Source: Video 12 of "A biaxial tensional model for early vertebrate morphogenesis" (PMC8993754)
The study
The authors propose a simple mechanical model in which forces acting along circular and radial lines of tissue shape the early vertebrate body and head. They compare computer simulations with time-lapse films of living chicken embryos.

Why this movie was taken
It follows the mouth territory of a chicken embryo at the stage after neurulation, when the embryo is no longer flat. It continues an earlier film (Video 11) of the same territory in the flat blastodisc. It is a single-panel greyscale time-lapse through a microscope at 4X magnification; no treatment, stain or fluorescent marker is mentioned. There are 99 frames. The time between frames, total duration and scale are not given, and no clock or scale bar is visible. The plain black areas at the margins appear to lie outside the recorded image.

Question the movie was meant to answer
How do the head and the mouth territory move and change shape, if at all, during this period?

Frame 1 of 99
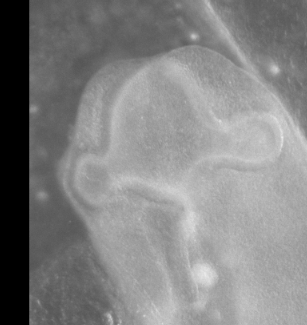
This is the head of a living chick embryo, unlabelled, so contrast comes from tissue thickness and edges. The neural tube has closed into a hollow brain, and its forebrain has pushed out a pair of optic vesicles, the future retinas. Here they are the two rounded lobes joined by tapering necks to the broad central chamber. Bright, smooth borders mark the neuroepithelial wall, while the granular tissue between that wall and the outer ectoderm is probably head mesenchyme, including neural crest. Where each vesicle tip lies against the ectoderm, that layer is where a lens would normally be induced; I see no lens pit.

In chick embryos, the mouth forms beneath the forebrain, where ectoderm meets the foregut endoderm in a thin oropharyngeal membrane. Fluid pressure in the brain, tissue growth and tension normally bend and enlarge the head around it. The film asks how that territory moves as the head leaves the flat plane, and whether forces along circular and radial tissue lines could explain it.

At the start, the vesicles are already evaginated, suggesting roughly the second day of incubation. They look unequal, probably because the head is turned or tilted. The mouth itself cannot be identified confidently, and a single frame shows no movement.

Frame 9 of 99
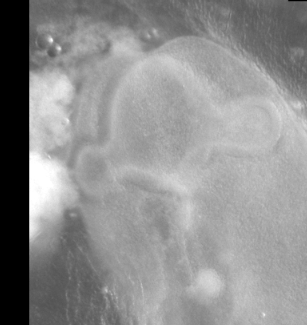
The head keeps its basic plan over this interval, with a forebrain and two optic vesicles still joined by open necks, so any remodelling is slow and modest. The forebrain wall rounds off at its front end, where the peaked outline becomes a smoother dome. That fits fluid pressure and growth of the neuroepithelium, although a slight tilt or change of focus could produce part of it. The vesicles have not visibly folded into cups, and I still see no lens pit.

The clearest drift is along the head's long axis. The forebrain and vesicles advance slightly while the bright round body behind them moves the other way, so the gap gradually widens. This suggests lengthening beneath the forebrain, but the body is unidentified and may lie at another depth or be loose.

Granular, droplet-bearing material, probably yolk, closes in on the smaller vesicle and hides its ectoderm. It appears to come from outside the head, so its spread is not head growth. The mouth remains unresolved.

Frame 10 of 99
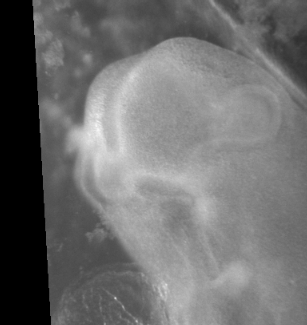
The head is most likely the same living structure seen after a break in recording, not one that reshaped itself in a single interval. The lighting, focus and image tilt all change at once, and the yolk-like mass vanishes, perhaps cleared away or left behind as the embryo shifted. Its loss supports the earlier reading that it lay outside the head.

With it gone, the surface ectoderm appears as a continuous sheet over the forebrain and the smaller optic vesicle. A narrow gap separates this sheet from the vesicle wall, so the two epithelia look close but distinct here, with no lens pit or cup visible.

The bright body behind the forebrain still sits at the end of a pale strand. Both have swung sideways at roughly constant spacing from the tissue beneath the forebrain, so the body is probably attached, not loose, and this step adds no evidence for lengthening. The swing fits a tilt or rotation better than growth. The mouth remains unidentified.

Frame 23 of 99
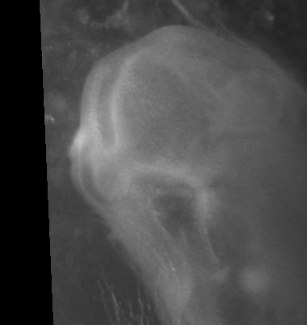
The head keeps pushing forward: the forebrain dome, its floor and the strand advance together, mostly early in the interval, then nearly stop. That is largely whole-head displacement, driven perhaps by growth and lengthening behind it. The dome also presses up to the membrane fold ahead of it, probably amnion or another covering sheet, whose line becomes hard to separate from the ectoderm.

The domed, streaked body beneath the head moves farther than the head does. Its rounded crown rises toward the head's lower edge over many frames, then fades. Such a slow advance suggests a sac filling or a membrane shifting, although tilt or focus could contribute.

The optic vesicle nearest the fold gradually loses its crisp wall while the forebrain's opposite wall stays sharper, so a roll or a change of focal depth is likely; it gives no evidence of regression or cup folding. The smaller vesicle's circle also softens. On that flank, the loose clump on the ectoderm compacts into a low bump, perhaps by shedding cells or debris.

Beneath the forebrain, the dark recess looks deeper and more open. It might border the foregut and mouth territory, but I cannot see an oropharyngeal membrane. The bright body has parted slightly from its strand, so my earlier view that it was attached now looks doubtful.

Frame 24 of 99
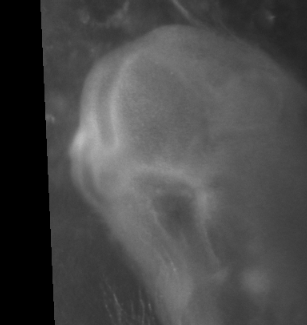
The head holds its shape and position over this single step, so the forward push described earlier remains paused. The forebrain dome, the floor beneath it and the dark recess keep the same outlines and spacing. On the flank, the ectoderm and the brain wall stay parallel with the same gap between them, and the low surface bump neither grows nor flattens. The slight softening of edges, including the fold ahead of the dome, is better explained by focus than by tissue change.

The pause tells us only that any growth, fluid pressure or tension acting here produces too little deformation to see in one step; it does not show that these forces are absent or balanced. The unidentified bright body stays beside the strand's end without rejoining it, which leaves its attachment unresolved. The mouth territory still shows no recognisable membrane or opening.

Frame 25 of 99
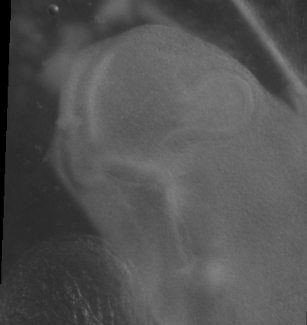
The head is most likely the same structure refocused after another break in recording, since lighting, tilt and sharpness all change in one step while the forebrain, its floor and the strand keep their arrangement. The optic vesicle near the membrane fold reappears with a smooth, rounded wall and a neck to the forebrain. Its earlier fading was therefore loss of focus, not regression. It is still a simple vesicle close beneath the ectoderm, with no evident cup or lens pit.

The smaller vesicle on the flank does not come back with it. Only curved layers under the ectoderm remain at that corner, so it has probably turned out of view as the head rolls, although depth of focus could also hide it.

The fold ahead of the head now stands clear of the ectoderm across a dark gap, so any earlier contact was not fusion. The flank bump has become a small ragged patch, which suits loose or shedding material better than a growing outgrowth.

The recess beneath the forebrain shows as a narrow slit, so its apparent deepening earlier may have depended on focal depth. The domed, streaked body's crown is sharp again and lies a little farther from the head than before the break; it may be heart, pericardium or a covering membrane. The mouth remains unidentified.

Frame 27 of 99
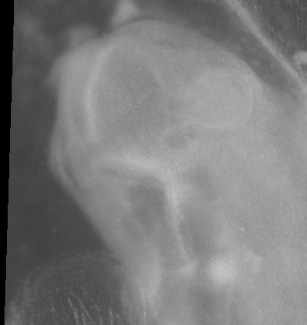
The head keeps its arrangement while the domed, streaked body withdraws from it: its rounded crown ends farther from the forebrain as the optic vesicle, brain floor and strand stay nearly in place. Lighting and focus change at every step here, so sagging, tilting or a partly emptied sac could each explain the shift. The body briefly shows a layered, granular wall, which suits pericardium or a folded membrane; frames this sparse cannot show beating.

Deeper focus now shows a dark zone on each side of the strand, one under the brain floor and one behind it. A thin partition between two cavities is how the oropharyngeal membrane would look edge-on, with the mouth pit, or stomodeum, in front and the foregut behind. In chick, growth of the head carries that membrane into the depth of the stomodeum (PMC4330794). The strand is therefore probably the best candidate for the membrane and the recess for the mouth cavity, although no marker tests this. The zones came into focus; this is no evidence that cavities opened.

The ragged patch on the flank disappears, supporting shed material rather than an outgrowth. The new boundary within the forebrain probably also reflects deeper focus.

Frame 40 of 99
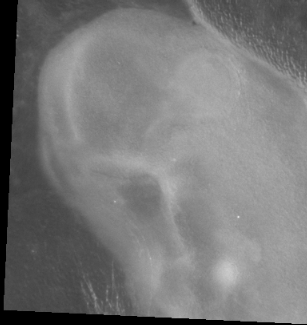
The front of the head enlarges by about 4% and turns by about 5° toward the flank opposite the fold, fastest early. The tissue around the strand and bright body turns about 3° the same way, so only some 2° is bending within the head, possibly the start of cranial flexure; the rest is rotation of the whole embryo or re-alignment of the movie. Growth and lumen pressure could explain the enlargement, though a tilt could mimic it.

The flank ectoderm smooths into one convex curve, perhaps stretched by the brain beneath. The membrane fold also moves in, so the gap ahead of the vesicle closes. The vesicle's neck blurs, probably from focus, and I see no clear cup.

The domed body reverses its withdrawal. Its crown rises within the first several frames until the rim lies against the head's lower edge, where it is hard to see, while the streaks remain. That slow rise looks more like a sac filling or a membrane sliding than a heartbeat, but pericardium remains possible.

The dark zones on either side of the strand persist, which supports two cavities with a partition between them. The strand shortens slightly, by roughly 4%, as its two ends approach; I see no opening in it.

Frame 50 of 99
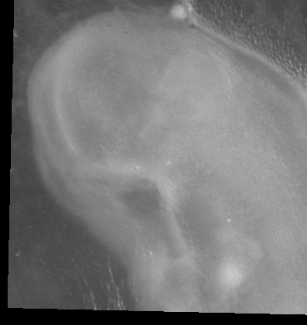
The front of the head is turning steadily about the region near the strand's lower end, probably cranial flexure. The dome's crest and the flank wall shift away from the membrane fold, and the floor's flank end dips toward the recess. The forebrain turns by about 4° while the tissue around the strand and bright body turns by only about 2°, so re-alignment or whole-embryo rotation cannot explain all of it: the head is bending or rolling within itself.

The optic vesicle travels nearly as far as the opposite forebrain wall, so the earlier enlargement does not visibly continue. Ectoderm and brain wall also keep their spacing, suggesting that the brain carries its covering along. Uneven growth of the neural tube's roof and floor could drive such bending, though tissue tension could contribute.

The strand, the possible oropharyngeal membrane, shortens by about 4% as its upper end sinks with the brain floor. This could mean that the edges of the mouth territory draw together, but a tilt would also foreshorten it. The fold separates again from the tissue beside the vesicle, confirming there was no fusion.

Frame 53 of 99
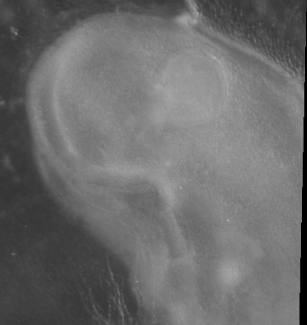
The front of the head keeps turning only slightly, if at all: the forebrain's flank wall and the optic vesicle's outer wall both lie a little farther from the membrane fold, while the strand stays in place. This is too small, across another apparent recording break, to count as strong new evidence of flexure, but it fits the earlier pattern of the vesicle moving with the brain and no clear widening.

The vesicle now shows a nearly complete rounded outline, and its fold-facing side has a double contour. That is probably the two surfaces of the neuroepithelium, or its wall beside the overlying ectoderm. It appears in one step, as the flank layers also sharpen, so refocusing explains it better than cup folding or lens thickening.

Fine lines run along the smooth tissue below the forebrain, perhaps creases in ectoderm or a covering membrane. They might reflect tension, but are not a mouth pit, and the recess's lower contrast does not show closure.

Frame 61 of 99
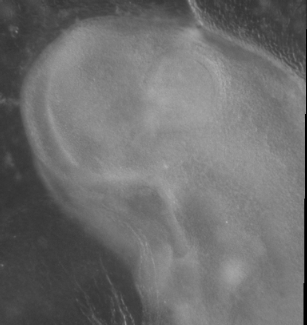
The front of the head keeps turning gradually, by about 3°, but the tissue around the strand shares more than half of that turn, so the bending within the head is only a degree or so. The crest draws back from its covering, the flank wall swings outward, and the brain floor drops toward the strand's nearly fixed end. The strand shortens by about 4% again. Rigid rotation or re-alignment alone would not shorten it, although an out-of-plane roll could, so slow cranial flexure remains likely but not proven. Faster growth of the brain's roof than its floor is a possible driver. The vesicle travels with the brain, without widening.

The smooth tissue below the forebrain bends more sharply, and its fine lines become clearer and more curved. They may be folds in a covering compressed inside the bend, making tension a less secure reading. The recess and the possible oropharyngeal membrane behind it keep their layout, with no opening visible.

A dim strip now borders the crest, probably membrane left behind as the head withdraws. The vesicle's double contour separates gradually, so wall or ectoderm thickening is possible, but an oblique view would look similar and no cup is evident. A tiny speck crosses the dark zone beside the strand and then vanishes, probably a loose cell or debris.

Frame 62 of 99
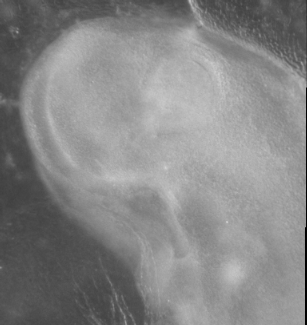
The head holds its shape over this single step. The forebrain's flank wall, the optic vesicle and the strand's end keep their places, and any further dip of the brain floor is too small to add to the case for flexure. Growth and bending here are therefore too slow to show between neighbouring frames. The whole field brightens and fine surface texture sharpens at once, which points to altered lighting and focus rather than a tissue response.

The short dark line on the vesicle's rear side, near its neck, becomes crisper in place. It was already faintly present, so it is probably an existing crease or wall of the neck where the vesicle joins the forebrain, not a new fold or the start of a cup. The vesicle's double contour keeps about the same spacing, so the apparent wall thickening gains no support.

The creased tissue below the forebrain keeps its curve, and still shows no mouth pit or opening.

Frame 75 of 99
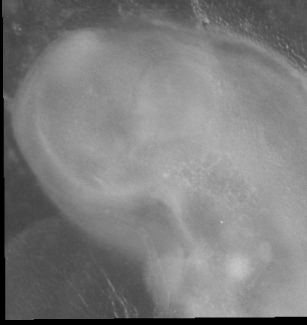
The front of the head keeps bending around the region near the strand, with little other change of shape. In the first ten frames the forebrain turns about 4° while the tissue behind turns about 2°, as the flank wall swings outward and the brain floor dips toward the bright body. The crest draws back from its covering. The bend between forebrain and underlying tissue sharpens gradually, without clear widening, which fits cranial flexure through faster growth of the brain's roof than its floor, though a roll could contribute. The strand shortens by about 7%, so the two ends of this possible oropharyngeal membrane draw together faster than before, unless it is being foreshortened. No opening shows in it.

Later, the optic vesicle's outline fades as a mesh-like texture emerges behind the brain floor. Because the brain walls also soften, the focal plane has probably changed relative to the head. The mesh may be mesenchyme or an early capillary plexus, but I see no flowing blood.

The domed body's rounded rim becomes distinct again just beneath the head, where it had been lying against the head's edge. It therefore stayed close by all along and was hard to see, which leaves both pericardium and a covering membrane possible.

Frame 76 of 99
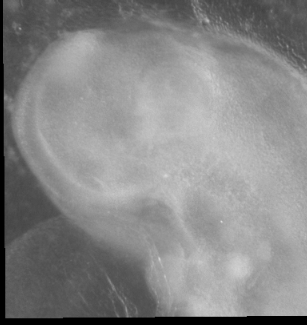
The head holds its shape and position over this single step, so the bending described earlier is again too slow to see between neighbouring frames. The forebrain's flank wall, its floor, the strand and the domed body all keep their places.

What changes is probably the depth in focus. The creases inside the bend below the forebrain, the flank's ectoderm and a grainy sheet over the vesicle side of the head all sharpen together, while the mesh behind the brain floor fades. The mesh therefore probably lies at a different depth from the creases, perhaps as mesenchyme or early capillaries under the ectoderm; its fading does not show vessels closing or cells dispersing.

A brighter curved rim returns on the vesicle side, possibly the vesicle's outer border or the ectoderm over it, but it is too diffuse to show a cup or lens. The creased tissue near the possible mouth territory still shows no pit.

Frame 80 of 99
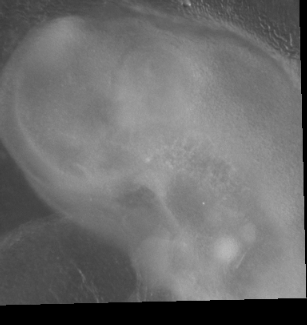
The forebrain keeps nearly the same shape while the domed body draws away from it. Its rounded crown and streaks recede step by step relative to fixed points in the head, and the space beneath the head deepens. Because the flank wall, brain floor and strand keep about the same spacing, this is sliding between two structures rather than further flexure; the shift of the whole field is re-alignment. The retreat is steady, unlike a beating heart, although frames this sparse could miss beats. If the body is heart or pericardium, it may be settling or being pulled rearward; a covering membrane sliding over the head is equally possible.

The mesh behind the brain floor sharpens again as the creases inside the bend fade. This supports the earlier view that the two lie at different depths, and the creases have not necessarily relaxed. The dark zones on both sides of the strand also become clearer, as expected if it separates the mouth cavity under the brain floor from the foregut; the partition shows no gap.

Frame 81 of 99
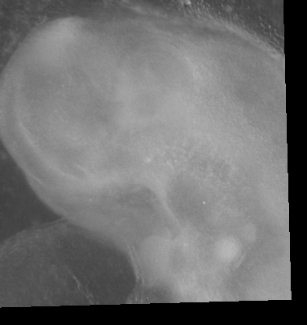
The head keeps its shape over this step, with no further bending visible: the forebrain's flank wall, brain floor and strand hold their spacing. The whole recorded field shifts around them, probably because the embryo or stage moved and the movie was re-aligned, so this is not tissue migration. The bright body and the tiny bright speck beside the strand keep their places relative to the head through that shift. Both therefore probably lie in or on the embryo, although this does not identify them.

The domed body's streaks move slightly farther from the head, continuing the earlier sliding, but its crown barely moves and one step cannot show whether the retreat persists. Its rim and the lined tissue edge facing it sharpen as the mesh behind the brain floor softens, which again fits different depths coming into focus. Those edge lines were already faintly present, so they are not new folds. The strand and the dark zones beside it keep their layout, with no sign of an opening.

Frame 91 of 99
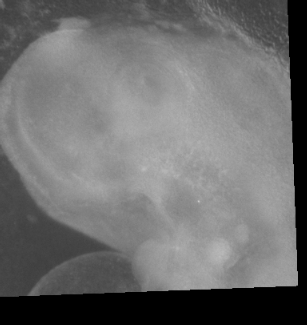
The front of the head settles back toward the tissue around the strand without bending further in view. The bright spot above the strand comes about 6% closer to the bright body and 9% closer to the tiny speck, and the crest and brain floor approach too. Yet the forebrain tips about 2° backward relative to the tissue behind it, and its outline shrinks by 3 to 4%. Flexure in the plane of view would tip it forward, so a roll out of that plane, a rocking of the head or compaction fits better. As the crest withdraws, a pale cap gradually separates from it, probably covering membrane or debris left behind.

The domed body keeps sliding rearward, fastest early. Its streaks are lost and its smooth, thin rim now abuts a rounded lobe below the strand. That outline suits pericardium, but no beating is visible and a membrane remains possible. The lobe was already faintly present, so it was uncovered or refocused rather than newly formed. By position it is probably the first pharyngeal arch, the future lower jaw, which would put the mouth cavity between it and the forebrain, in front of the strand. No opening shows there.

Faint arcs around a darker patch sharpen over the vesicle. They may mark the developing eye, but do not establish a cup or lens.

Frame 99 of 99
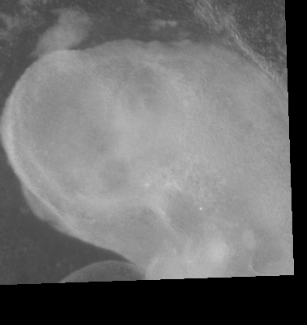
The front of the head keeps sinking toward the tissue around the strand, mostly late in the interval. The bright spot above the strand ends about 11% closer to the bright body, and the crest and tiny speck approach it too. This is again not more bending in view: the forebrain lags about 2° behind the turn of the tissue beneath it, and its outline shrinks by another 3 to 4%. Roll or rocking out of the plane, or compaction, probably dominates. Meanwhile a thin flap gradually appears outside the flank's sharp edge, and the space between brain wall and surface narrows at the front. Such a flap could be the head's far side coming into view, which would support a roll, or ectoderm or membrane buckling.

The upper surface withdraws from its covering, opening a dark gap, and the pale cap spreads into a ragged plume, more like trailing debris or membrane than growing tissue.

The domed body keeps nearly the same distance from the forebrain, so its earlier retreat has slowed. A curved rim sharpening behind the bright body may border a pharyngeal arch. The head clearly moved and probably bent during the film. The strand and recess remain the best candidates for the oropharyngeal membrane and mouth cavity, and no opening became visible.

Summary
The early chick head is a fluid-filled brain with paired optic vesicles, wrapped in mesenchyme and ectoderm. In other work, lumen pressure, uneven growth and tissue tension bend and turn it as the mouth territory forms beneath the forebrain. At frame 1 both vesicles lie beside the forebrain. By frame 25 the smaller one is no longer distinct on the flank, and by frame 53 the remaining vesicle overlaps the forebrain. Taken together, this suggests the head rolled toward a side view.

From frames 27 to 75 the forebrain swung outward and its floor dipped toward the strand. Within the continuous stretches up to frame 72 it turned by roughly 7° more than the tissue behind it, probably as cranial flexure. From frames 81 to 99 the front of the head sank toward that tissue without tipping further forward; it tipped back by about 4° in all, so roll, rocking or compaction fits better there. The domed body rose toward the head (frames 10 to 20), fell back (25 to 27), rose against it again (by about 33) and retreated (76 to 91). Recording breaks and re-alignment limit comparison of absolute positions.

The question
The movie answers this partly. The head clearly moves and changes shape: its peaked, two-vesicle outline (frame 1) becomes a large rounded dome (frame 53) that hangs over the tissue below it (frames 76 and 99). Forward shift, modest flexure and probable roll all contribute, but a single view cannot separate them. The authors' description of the film is that the head rocks and flexes forward, the edges of the mouth territory constrict and the gums start to form; the rocking and flexing agree with what I see. For the mouth, the strand between the recess under the brain floor and the dark zone behind it is placed like an oropharyngeal membrane between stomodeum and foregut, with the first pharyngeal arch probably the lobe below it (frames 80 and 91). The strand shortens by 4 to 7% in each continuous stretch from frames 27 to 75. That is compatible with the mouth edges drawing together, but foreshortening could produce it. No opening appears. Circular and radial forces could drive these movements, and the authors attribute head flexure to a contracting ventral ring, but no force was measured here, so growth could explain them too.

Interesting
The change from two vesicles to one overlapping the forebrain may be cranial torsion, in which chick heads normally turn onto the left side. I am moderately confident; mounting tilt could mimic it. Three-dimensional live imaging with labelled left and right vesicles would test it.

The strand may be the oropharyngeal membrane seen edge-on. I am moderately confident from its position alone. Labelling foregut endoderm and oral ectoderm, or sectioning the filmed embryo, would test it, and following its length in three dimensions would show whether the mouth territory truly constricts.

The domed body advances and retreats slowly more than once, so it behaves like a sac filling and emptying or a membrane sliding, rather than tissue separating once. It may be pericardium or a covering membrane. My confidence is low. Fast imaging for heartbeat, or a cardiac marker, would identify it; restraining it would show whether its position affects flexure.

A mesh-like texture appears behind the brain floor by frame 76 and persists at frame 99. It could be a capillary plexus or mesenchyme, visible partly because focus changed. My confidence is low. Injecting fluorescent dextran into the circulation would reveal perfused vessels, while endothelial and neural crest markers would distinguish the cells.

